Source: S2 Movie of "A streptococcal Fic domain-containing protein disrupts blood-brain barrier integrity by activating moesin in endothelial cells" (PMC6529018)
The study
The authors ask how Streptococcus equi subsp. zooepidemicus, a bacterium that can cause meningitis, gets across the blood-brain barrier, and what part its Fic domain-containing protein BifA plays. Monolayers of cultured human brain microvascular endothelial cells (hBMECs) serve as a model of the barrier.

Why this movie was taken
It is one of two movies of hBMEC monolayers given purified BifA (10 µg/ml in DMEM); separate movies show cells given a BifA H247A mutant or DMEM alone. Cells were grown 7–9 days to confluence and filmed live at 37°C with a 20x/0.50 objective. Single panel, greyscale, apparently transmitted light, with no fluorescent marker described. Red arrows were added by the authors at fixed positions to point out places of interest. The red number in an upper corner is time in minutes, from 0 to 334 in the frames supplied; the methods state 30 s intervals for 300 min, so the exact frame spacing is unsure. Scale bar 50 µm.

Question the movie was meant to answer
Does the appearance of the cell layer change after BifA is added, and if so, when, where and how?

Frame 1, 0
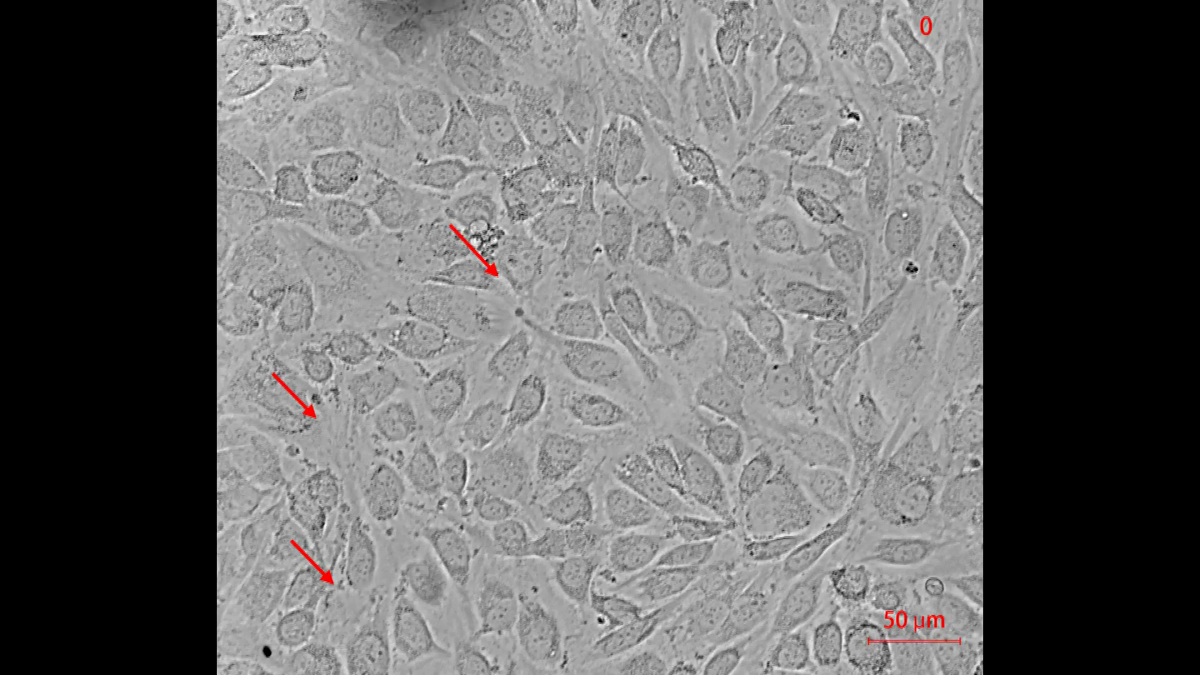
The brain endothelial cells are still a spread, essentially continuous sheet, the flat layer that in a vessel separates blood from brain. In such endothelium, tight and adherens junctions seal neighbouring cells and connect to cortical actin, so the barrier depends on a balance between adhesion and actomyosin pull. BifA carries a Fic domain. In Vibrio, the Fic effector VopS attaches AMP to Rho GTPases and inactivates them (PMC4177925), but BifA is reported to act on moesin, an ERM protein that ties cortical actin to the membrane, activating it in brain endothelial cells (PMC9138245). This unlabelled movie cannot show either mechanism; the H247A mutant probably tests the need for Fic activity. The question here is whether purified protein, without bacteria, makes the sheet change shape or open.

At clock 0 most cells adhere well: oval nuclei show distinct nucleoli, and granular, organelle-rich cytoplasm around them thins into smooth, pale lamellae that meet or overlap neighbours. Those pale areas between cell bodies, including at the arrows, therefore look like thin cytoplasm rather than holes, though unlabelled contrast cannot show whether junctions are sealed. The sheet is uneven from the start, with polygonal cells beside spindle-shaped ones, fine striations that may mark tension near the central arrow, and a few vacuolated or compact, possibly dying cells. These are the baseline for judging later change.

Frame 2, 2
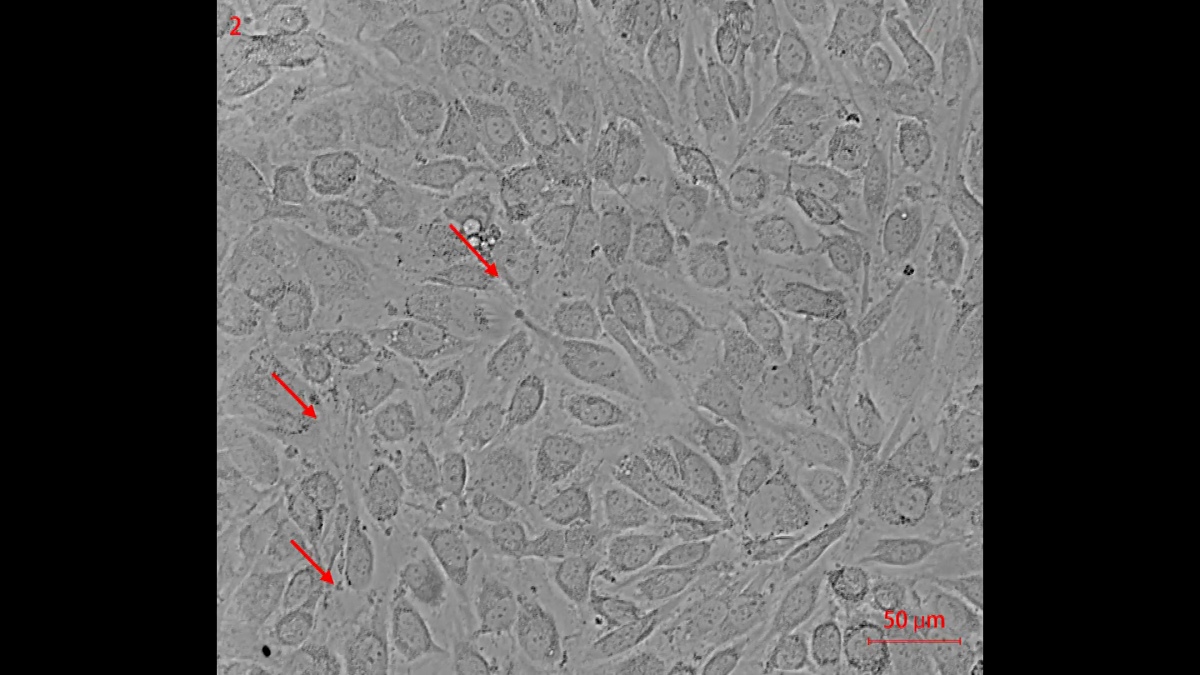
The endothelial sheet is holding its shape through the first two minutes of the record. Cells at all three arrows keep their neighbours and their thin lamellae, and the fan of striations converging near the central arrow is still there, so whatever tension it reflects has neither visibly pulled the cells apart nor relaxed. BifA has caused no abrupt contraction or lysis over this interval. That does not exclude early signalling or junction changes too small for unlabelled contrast to show.

The one local change is in the vacuolated cluster above the central arrow, where the rounded, refractile bodies have rearranged and one now stands out as a larger, clear sphere. They may be vacuoles or blebs of a stressed or dying cell that are swelling or shifting, although a small focus change could exaggerate this. Because the cluster was already present at clock 0, it is weak evidence for a BifA effect.

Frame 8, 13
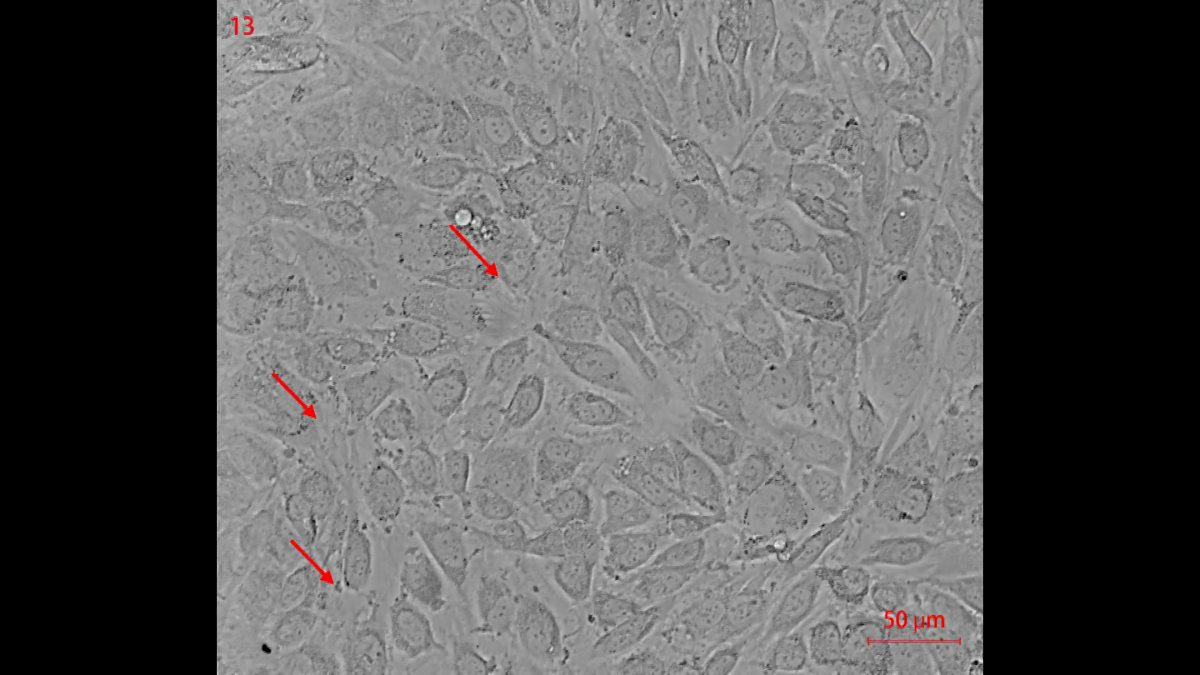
One spindle-shaped endothelial cell beside the central arrow has begun to lose its hold on its neighbour. The knob at the end of its process, where the fan of striations converged, barely moves until about clock 7, then slides steadily back toward the cell body, about 13 µm in all, and the tip becomes blunter. A hold followed by quickening retraction suggests an adhesion under load that yields, with actomyosin then drawing in the process. Weakened attachment, stronger contraction or ordinary tail retraction would all look like this, so BifA's role is unproven.

The fan persists across from the retreating tip, fainter at its focus, so the neighbour has probably not fully relaxed. The smooth area left behind could be its thin lamella or newly exposed substrate.

Cells at the other two arrows keep their contacts, so the sheet shows local loosening, not general contraction. The large sphere in the vacuolated cluster persists, and another appears near an elongated cell by clock 7, then dwindles, probably a transient bleb or vacuole.

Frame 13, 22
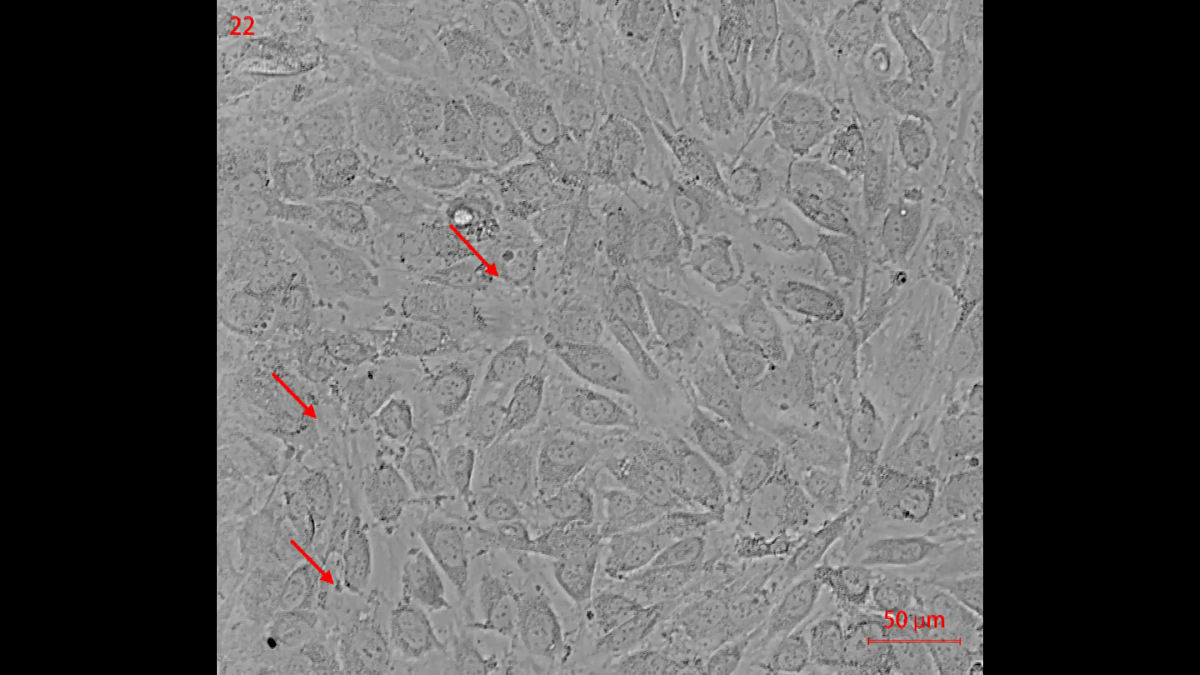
The spindle-shaped cell beside the central arrow is still drawing in its process, but more slowly: the tip recoils roughly 8 µm more over these nine minutes and ends as a rounded knob. Slowing after release is what a process does when its stored tension runs down and actomyosin takes up the slack. The neighbour's fan of striations is fainter and less clearly focused, which fits partial unloading of the tension that once met at that tip.

Elsewhere most cells keep their neighbours, but several below the centre and toward the lower arrow have sharper, brighter margins beside smooth pale strips. They may be starting to pull in thin lamellae, though a focus change by clock 22 could produce the same edges, so I would not call these gaps yet.

The vacuolated cluster keeps its large sphere while its smaller bodies darken, and a dark round body becomes distinct in the cell next to the central arrow. It is possibly a vacuole, again sensitive to focus. Local retraction remains the clearest event, and BifA's role is still unproven.

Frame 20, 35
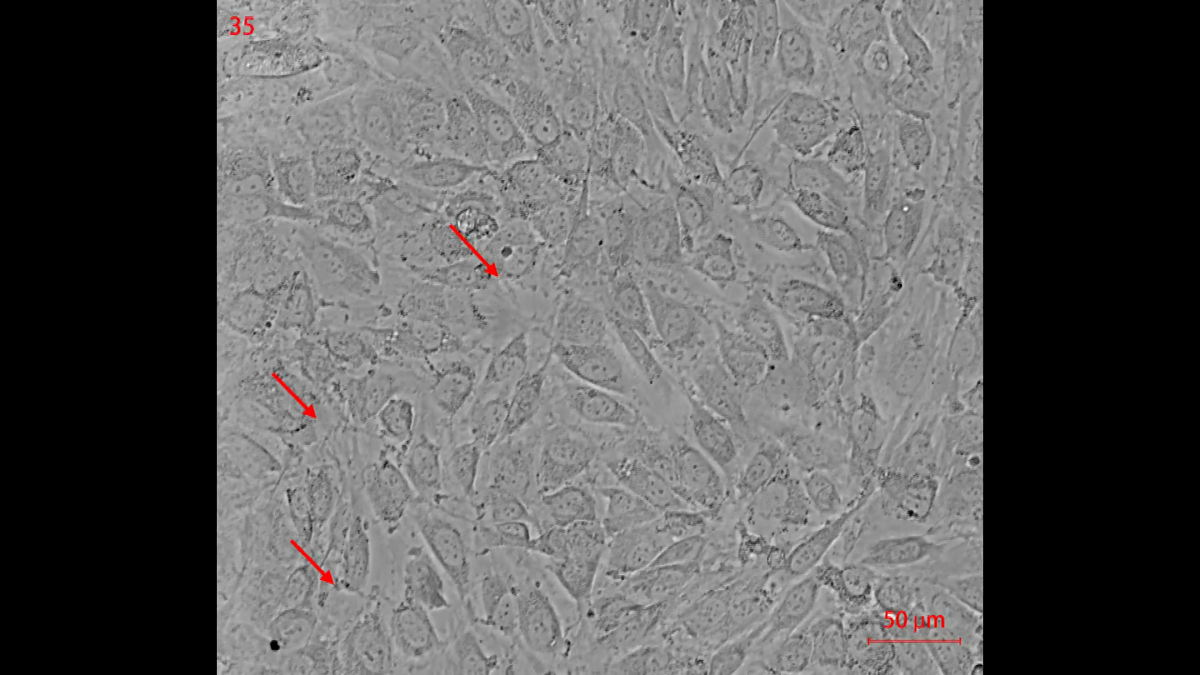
Cells around the central arrow are rearranging after the spindle-shaped cell let go, while the sheet as a whole still holds together. The spindle cell goes on drawing in its process: the tip retreats roughly 8 µm more, at about 0.7 µm per minute against nearly 2 µm per minute just before clock 13, and its knob merges into the cell body. This is what stored tension running down would look like, with actomyosin taking up the slack. Across from it, the neighbour's dark striations give way to a smoother fan with fine, pale ribs reaching toward the arrow, and by clock 35 a blurred, smoother spot lies at the fan's edge. This may be a lamella thinning or remodelling, retraction fibres, or the start of an opening; the spot is not yet sharply bounded.

Near the vacuolated cluster, a spindle-shaped cell becomes slimmer, with a sharper tapering process, which suggests modest local contraction, though some sharpening elsewhere may be focus. I see no clear gap at the other two arrows.

The cluster's large sphere loses its even brightness by about clock 28, but keeps a round outline about its old size, now packed with smaller vesicle-like bodies, so an already stressed cell's bleb or vacuole is changing content rather than breaking up. The dark body nearby also persists, so it is probably a real inclusion. None of this yet shows a BifA-specific effect.

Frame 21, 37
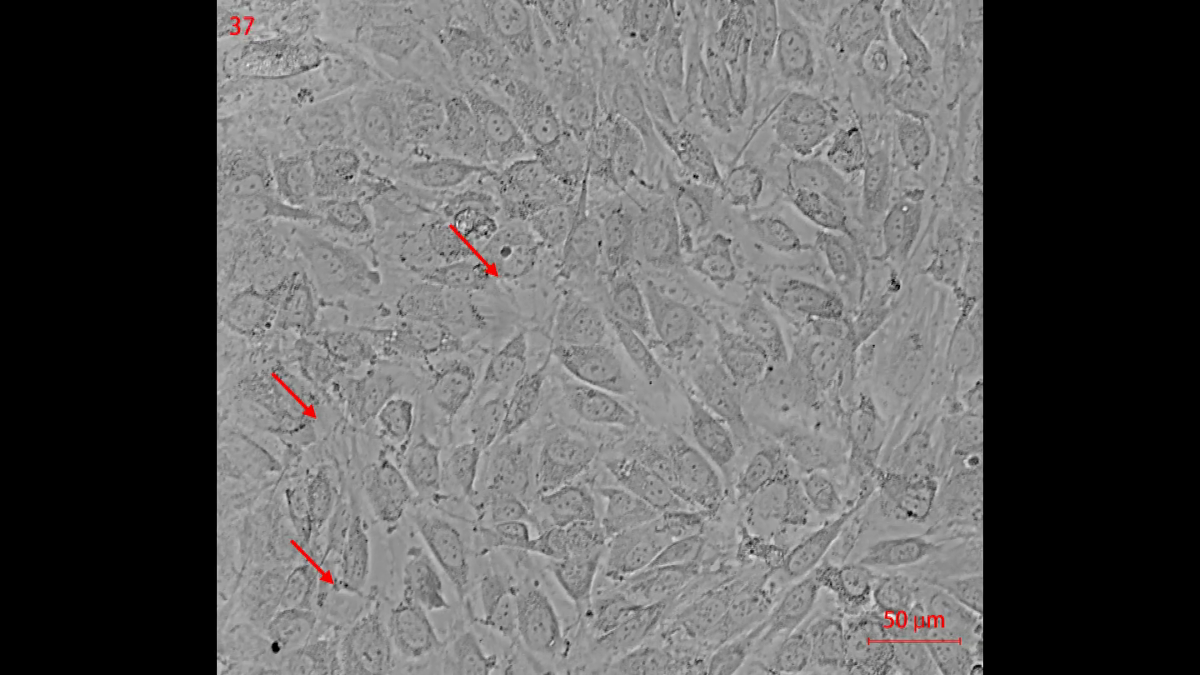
The endothelial sheet is essentially holding steady over these two minutes. Cells at all three arrows keep their neighbours, and beside the central arrow the smooth fan with its pale ribs is unchanged. This fits a cell that has spent its stored tension, with no sign that its release is spreading through the layer. In the right half, the broad cell with long parallel striations, probably actin bundles, also keeps its shape, so there is no general contraction or loss of stress fibres here.

The small changes lie in cells that already looked stressed. A rounded, clear body beside the granular material at the end of an elongated cell near the lower right loses its outline, probably a bleb or vacuole collapsing. The vacuolated cluster near the central arrow is less refractile, though focus could contribute. The broad cell to its left may be blunting its tapered end into a darker knob, too slightly to call retraction yet. None of this shows a BifA effect.

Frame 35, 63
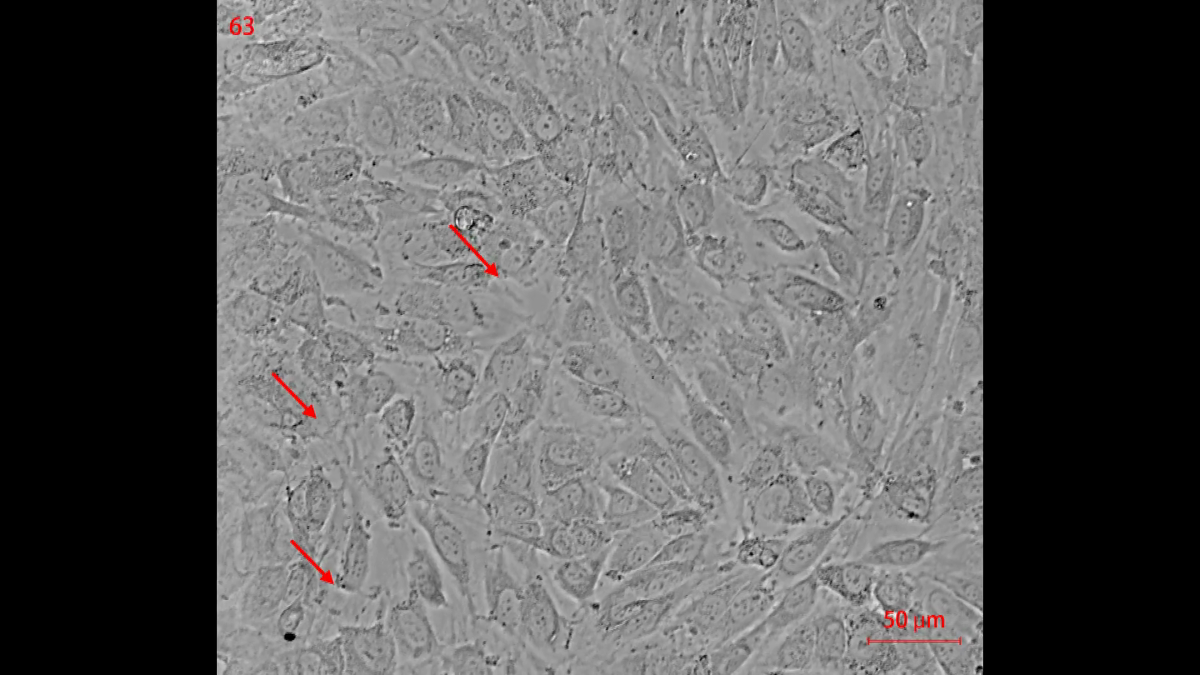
The endothelial sheet acquires a small, lasting opening beside the central arrow, while contacts close up elsewhere. By about clock 47 a nearly featureless patch some 15 µm across lies where the spindle cell's process had reached, at the edge of the neighbour's ribbed fan, and it holds that size to clock 63. It lacks the granules and ribs seen in the thin cytoplasm around it, so margins drawing back have probably bared the substrate, although an extremely thin lamella cannot be excluded. The cell on the patch's far side becomes narrower and more peaked, so it may be one of the margins giving way.

Below, contacts move the other way. The spindle cell and an oval neighbour, separated at clock 37 by a bright-edged strip, lie almost side by side by about clock 56, and a broad bright crescent beside another cell thins to a line. The strip beside a narrow cell further down stays open. So the sharp margins I flagged at clock 22 do not share one fate: lamellae re-spread in some places and not in others. The tapered cell to the left of the arrow is pointed, so its suspected blunting did not progress.

The dark inclusion shrinks and fades, possibly a vacuole being emptied or moving out of focus. There is no widespread contraction, so any BifA effect on cell shape is slow and local so far.

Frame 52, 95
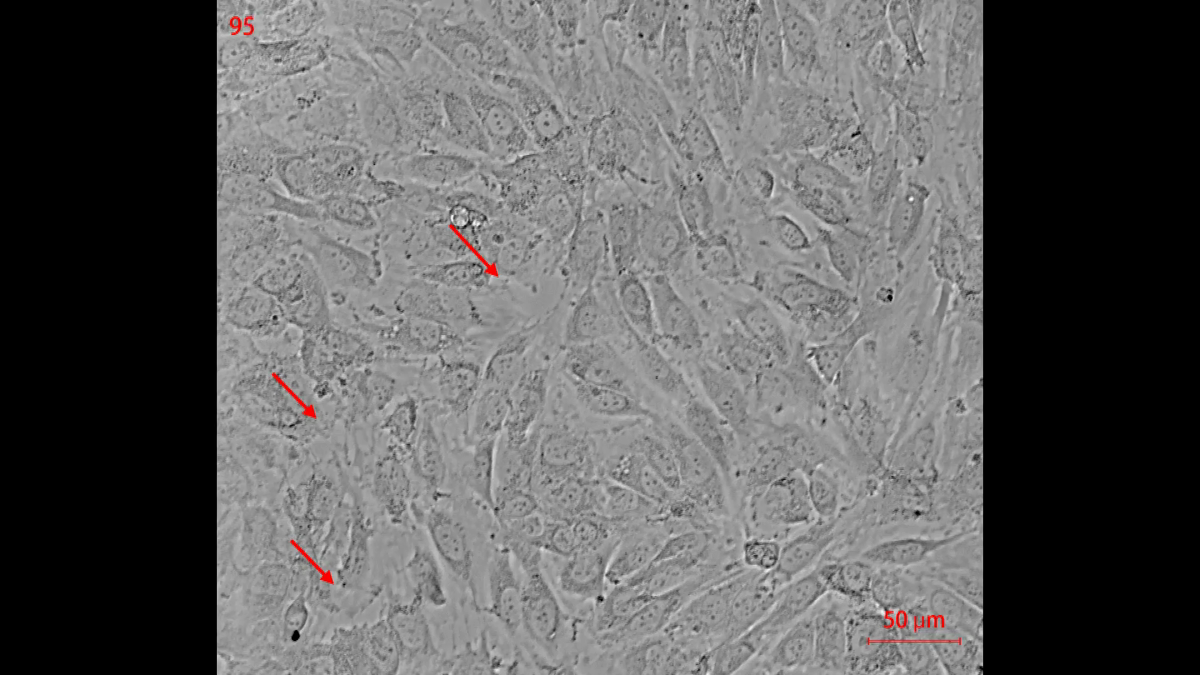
The opening at the central arrow enlarges as the cells around it draw in. The featureless patch grows from about 110 to 180 µm², to some 20 µm across, and gains a smooth, curved, beaded border by clock 95. The cell on its far side shrinks from a spread outline to a compact triangle with a dark near edge, so retraction of that margin, besides the early loss of the spindle cell's process, probably helps widen the patch.

Another endothelial cell pulls in its margins far from the arrows, beside the large cell with long parallel striations. Bright points appear at its edge by about clock 69; it is a small triangle with concave, bright sides by clock 84, and these sharpen through clock 95. Concave sides between pointed corners suggest actomyosin pulling on a few remaining adhesions while the edge between them withdraws. Near the lower arrow, a granular cell presents a scalloped, bright-rimmed margin to a smooth area, as a retracting edge held at points would.

Near the lower right, the granular, vacuolated cell draws together into a compact, sharply bounded body by about clock 78, probably rounding up under stress or dying; it looked abnormal before. Most cells remain spread. Contraction therefore appears cell by cell, compatible with slow BifA action but also with ordinary turnover.

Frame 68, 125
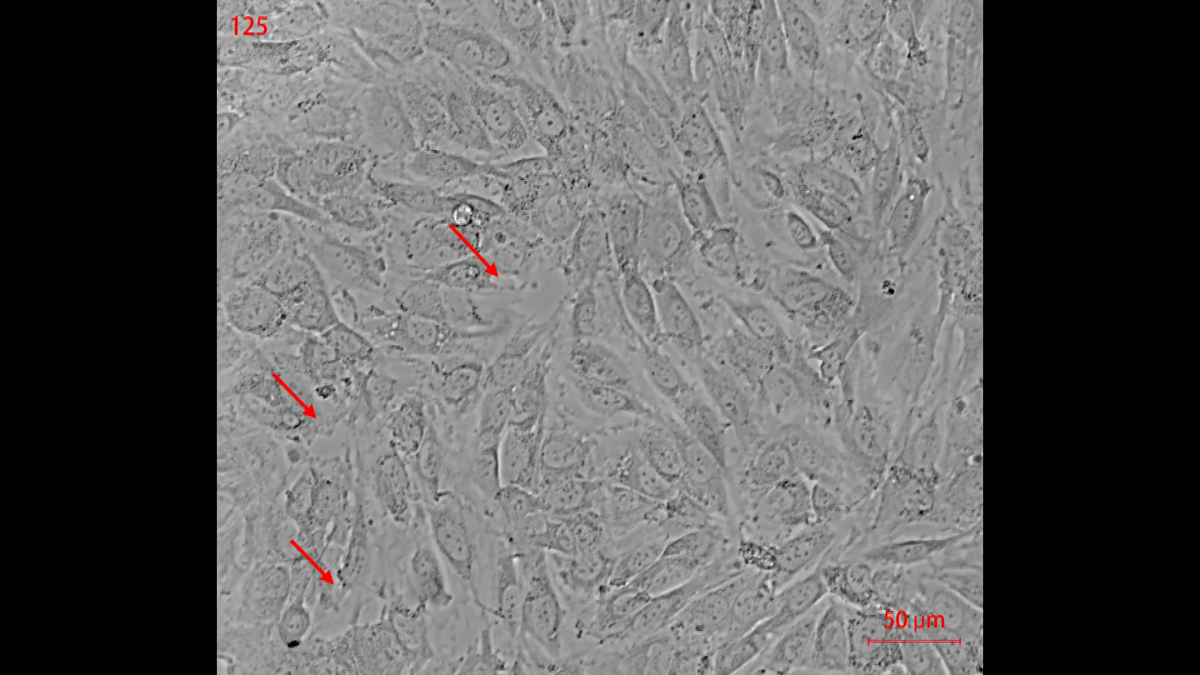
The sheet now opens at a second arrow while the central gap enlarges and then holds. The central patch reaches about 240 µm² by clock 106, roughly 20 by 25 µm, and stays near that size, so the pull on its rim is probably balanced again by adhesion. At the middle arrow, a smooth patch absent at clock 63 becomes distinct between about clock 95 and 112 and is some 20 µm long by clock 125, lying between the granular cell and thin streaks of a neighbour. Withdrawal of thin margins there would explain it, though an ultrathin lamella remains possible.

Elsewhere retraction is mixed with relaxation. Right of centre, two adjoining cells face each other across a sharp bright seam; one is wedge-shaped and carries a small round knob at its tip throughout, probably a bleb or the remnant of a withdrawn process. The bright sides of the triangular cell beside the striated one soften.

The compact granular cell at lower right loses its sharp outline between about clock 114 and 120 and becomes a cluster of refractile vesicles, more like blebbing or collapse of a dying cell than re-spreading. This cell was abnormal from early on, so its death would not by itself point to BifA.

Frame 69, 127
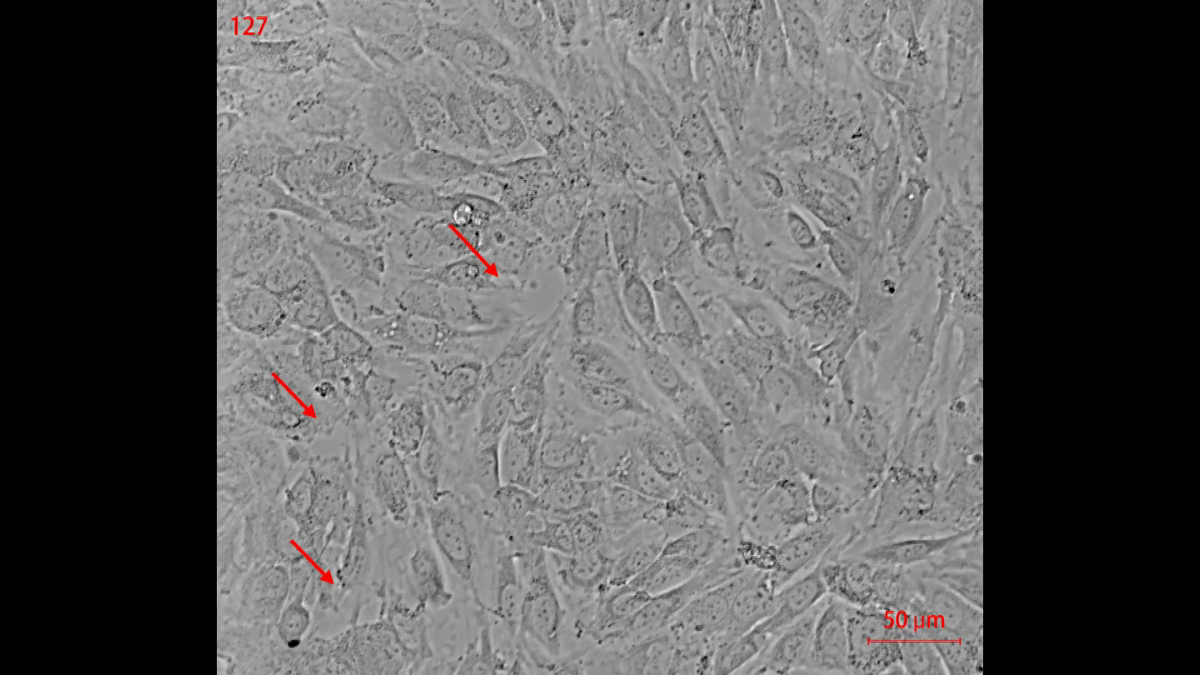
The endothelial sheet is essentially unchanged over these two minutes, so the contractions noted earlier are not followed by sudden detachment. The triangular cell beside the broad striated cell keeps its concave sides and pointed corners, and the two cells lower down still face each other across the same bright, narrow strip. Shapes held this steadily suggest that actomyosin pull is balanced for now by the remaining adhesions, rather than edges peeling away faster than they can be held. The broad cell also stays spread.

At the central and middle arrows, the smooth patches neither widen nor refill visibly. The compact granular body at lower right remains clustered and refractile, with only a slight change in its inner texture, so nothing here shows whether it is recovering or dying. If BifA is acting on cell shape, it is doing so too slowly to register in this interval; junction permeability cannot be judged from this contrast.

